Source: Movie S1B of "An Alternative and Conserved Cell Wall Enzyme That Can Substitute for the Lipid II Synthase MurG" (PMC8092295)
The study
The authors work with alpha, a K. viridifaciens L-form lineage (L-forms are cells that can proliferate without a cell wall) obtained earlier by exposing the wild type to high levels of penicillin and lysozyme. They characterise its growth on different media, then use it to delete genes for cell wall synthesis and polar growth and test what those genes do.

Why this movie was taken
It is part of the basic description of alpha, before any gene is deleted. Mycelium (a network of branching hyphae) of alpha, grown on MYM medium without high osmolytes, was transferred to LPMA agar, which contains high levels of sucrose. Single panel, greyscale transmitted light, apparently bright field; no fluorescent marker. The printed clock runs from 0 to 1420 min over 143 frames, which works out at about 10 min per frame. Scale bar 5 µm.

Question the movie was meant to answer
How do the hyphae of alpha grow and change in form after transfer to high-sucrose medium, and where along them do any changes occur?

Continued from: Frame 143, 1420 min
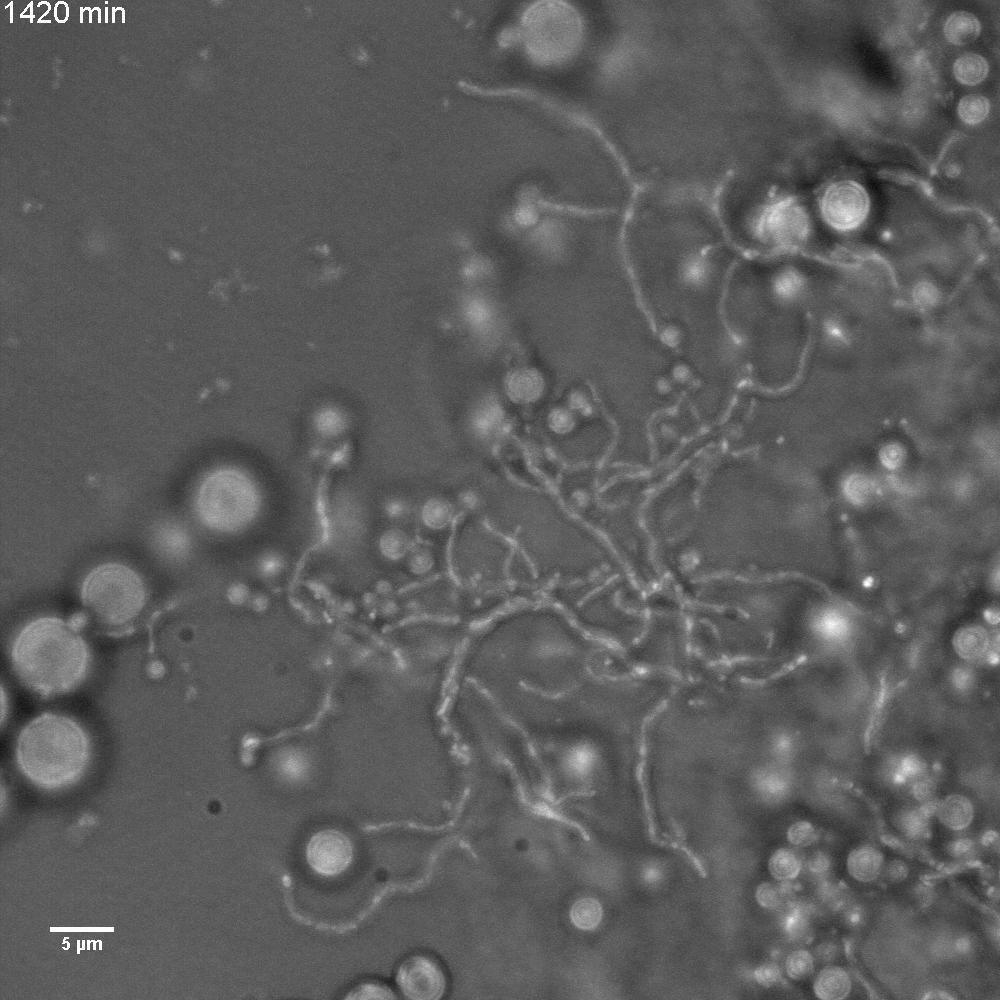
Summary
Alpha builds hyphae by inserting wall at their tips, and in sucrose it can also survive without that wall. From 0 to 300 min the mycelium extended walled tips at roughly 1-2 µm per hour and set up new branches. Between 300 and 310 min many left-side and upper ends extruded spheres of up to about 4.5 µm, and a loop of hypha behind the tips became a row of small round bodies. Probably the wall yielded and turgor drove out membrane-bound cytoplasm.

Tubular growth and extrusion then ran side by side. Further sites converted between 530 and 540, 720 and 730, 730 and 740, 750 and 770, 780 and 800, 870 and 880, 910 and 920, and 1100 and 1110 min, while tip extension slowed and had nearly stopped by 780 min. One large free sphere roughly doubled in volume between 340 and 450 min, then held its size; the far-left one widened from about 4.5 to 6 µm by 890 min. This suggests added membrane as well as water uptake.

From about 1320 min, and most strongly at 1380-1400 min, incoming round cells shoved the far-left sphere aside without visible rupture. Most older segments remained tubular, and no sphere clearly divided.

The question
The movie answers partly. After transfer, alpha's hyphae first extend and branch as tubes, then many release spheres, mainly at free ends. The 300-310 min interval shows the onset best, 330 min shows a sphere joined to its hypha, and 530-540, 730-740 and 870-880 min show later conversions within one 10-minute step. Comparing 0 with 1420 min shows that most older segments kept their shape.

Sites behind tips also changed: the left-side loop at 310 min and the bend of the upper-left side branch at 730 min. Bodies beside the left-side loops (950 min) and near a descending tip (1150-1200 min) are less certain, because cells may have drifted or come into focus. Many spheres predate filming, so their origin is unknown. Wall loss, viability and proliferation of the released cells are not shown.

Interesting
1. Many ends extruded almost together after five hours, whereas later ones failed one by one. A shared stress may have struck tips at a vulnerable stage, with local wall failure later. I am confident of the burst, because several sharp, bare tips gained spheres within 10 minutes, but not of its cause. Microfluidic sucrose steps with z-stacks and labelled DivIVA could test this.

2. Some spheres held more volume than one tip could supply, and one kept enlarging for over an hour without clear division, whereas free alpha cells in the companion liquid-medium movie break up into clusters of smaller bodies within hours. This could reflect cytoplasm drawn from behind, then membrane synthesis that stops before division. I am fairly confident of the large volumes and of the early growth, less of the membrane source. Cytoplasmic GFP with photobleaching, membrane dye and a fatty-acid synthesis inhibitor would separate these sources; DNA staining would show whether spheres carry chromosomes.

3. Some tips, such as the upper leading one, stalled for hours yet stayed tubular, while others gave way after a long pause, such as a descending tip at 780-800 min. In K. viridifaciens germlings, tip arrest also precedes extrusion (PMC6279842). The walls that held may have matured, or turgor may have fallen. I am confident of the stall, not its cause. Fluorescent D-amino acids and a viability dye could distinguish these.

